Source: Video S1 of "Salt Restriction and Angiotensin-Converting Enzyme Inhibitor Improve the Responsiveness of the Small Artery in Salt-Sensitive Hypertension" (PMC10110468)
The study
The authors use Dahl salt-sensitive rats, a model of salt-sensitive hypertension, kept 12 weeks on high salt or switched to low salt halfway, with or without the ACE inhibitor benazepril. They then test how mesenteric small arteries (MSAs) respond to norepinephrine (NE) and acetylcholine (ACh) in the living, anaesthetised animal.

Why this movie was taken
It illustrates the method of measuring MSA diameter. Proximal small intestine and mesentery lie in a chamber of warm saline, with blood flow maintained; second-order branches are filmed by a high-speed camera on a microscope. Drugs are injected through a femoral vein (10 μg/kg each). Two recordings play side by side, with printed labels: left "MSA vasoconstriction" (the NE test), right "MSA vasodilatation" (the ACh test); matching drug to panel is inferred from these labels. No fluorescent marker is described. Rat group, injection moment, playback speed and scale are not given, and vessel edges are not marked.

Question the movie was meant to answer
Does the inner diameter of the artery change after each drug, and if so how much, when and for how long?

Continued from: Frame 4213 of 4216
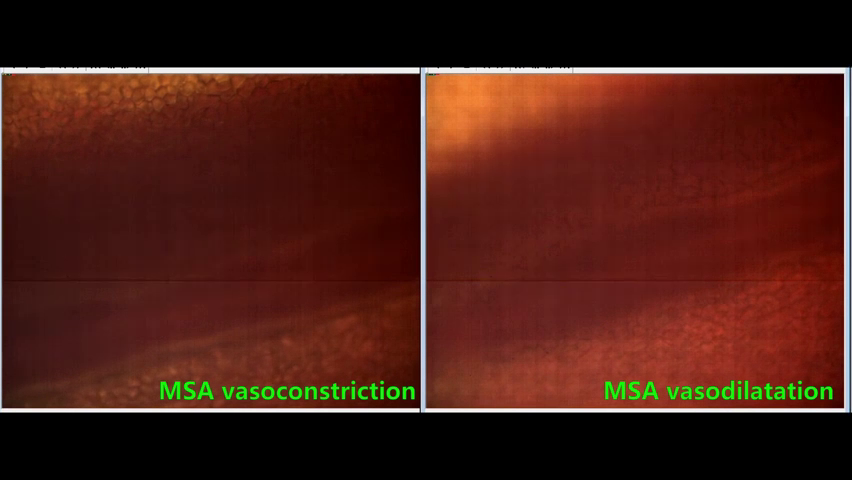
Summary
Mesenteric small arteries help set gut flow: smooth-muscle force opposes distending pressure, NE should raise that force through α1-receptors, and ACh should lower it through endothelial signals. In the NE recording, the presumed artery, a redder channel beside a broader presumed vein, first widens slightly. Its fat-side wall then turns inward at about frame 650, and the channel narrows along its length by about 40% to half, reaching its narrowest by about 1265.

It holds to about 1600 and loosens slowly, with clear outward movement of the fat-side wall from about 2050. It is nearly fully open by about 2700. A second, shallower constriction follows, narrowing it by a quarter to a third by about 3100. It then reopens to its earlier width or slightly beyond by about 4000. In the ACh recording, the presumed arterial channel, between an inner stripe and the nearer fat, holds its spacing to about 1000. It then probably widens, by 12 to 20% at most between about 1600 and 2150, and returns close to its earlier width by about 2800.

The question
The movie answers in relative terms. For NE, yes: the artery constricts by about 40% to half, starting near frame 650, mostly complete by 1135 and almost fully reversed by 2700. The whole first cycle therefore lasts about 2000 frames. For ACh, probably yes: dilation of about a tenth to a fifth starts near frame 1050 and has mostly faded by about 2360. The inner stripe and flanking fat move apart in opposite directions, which a rigid shift cannot do, but focus changes at the same time and softens the edges. Both figures are spacings between wall lines or tissue edges, not marked inner diameters. Missing scale, playback speed and injection times prevent absolute diameters, latencies in seconds or doses per response. They leave each drug as the likely cause rather than the proven one.

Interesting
1. The NE artery constricts twice. A second dose, a baroreflex or sympathetic rebound, a myogenic response to returning pressure, or vasomotion could each explain the second cycle. Confidence is high that the wall moves and low for the cause. A record of injection times and arterial pressure, repeated with α1-blockade, would separate them.

2. The broad vessel does not follow the artery. It keeps its width during the first closure, is about a tenth narrower near frame 2360 as the artery reopens, does not narrow during the second constriction, and widens to the end. A delayed venous response, altered inflow, or an artery pressing into its neighbour are possible. NE contracts isolated mesenteric vein in the dog (PMC1183225). Confidence is moderate for the timing and low for the cause, since fat overlaps its far edge. Labelled plasma and tracking of both vessels would test it.

3. The artery closes mainly from its fat side, whereas during reopening the wall shared with its neighbour also moves. One wall may be tethered, so tracking a single wall would misstate the response. Confidence is moderate for the asymmetry and low for the cause. The fat may matter chemically too: rat mesenteric fat takes up NE and reduces contraction to it (PMC5296360). Three-dimensional imaging of labelled walls, with and without the fat, would test both ideas.

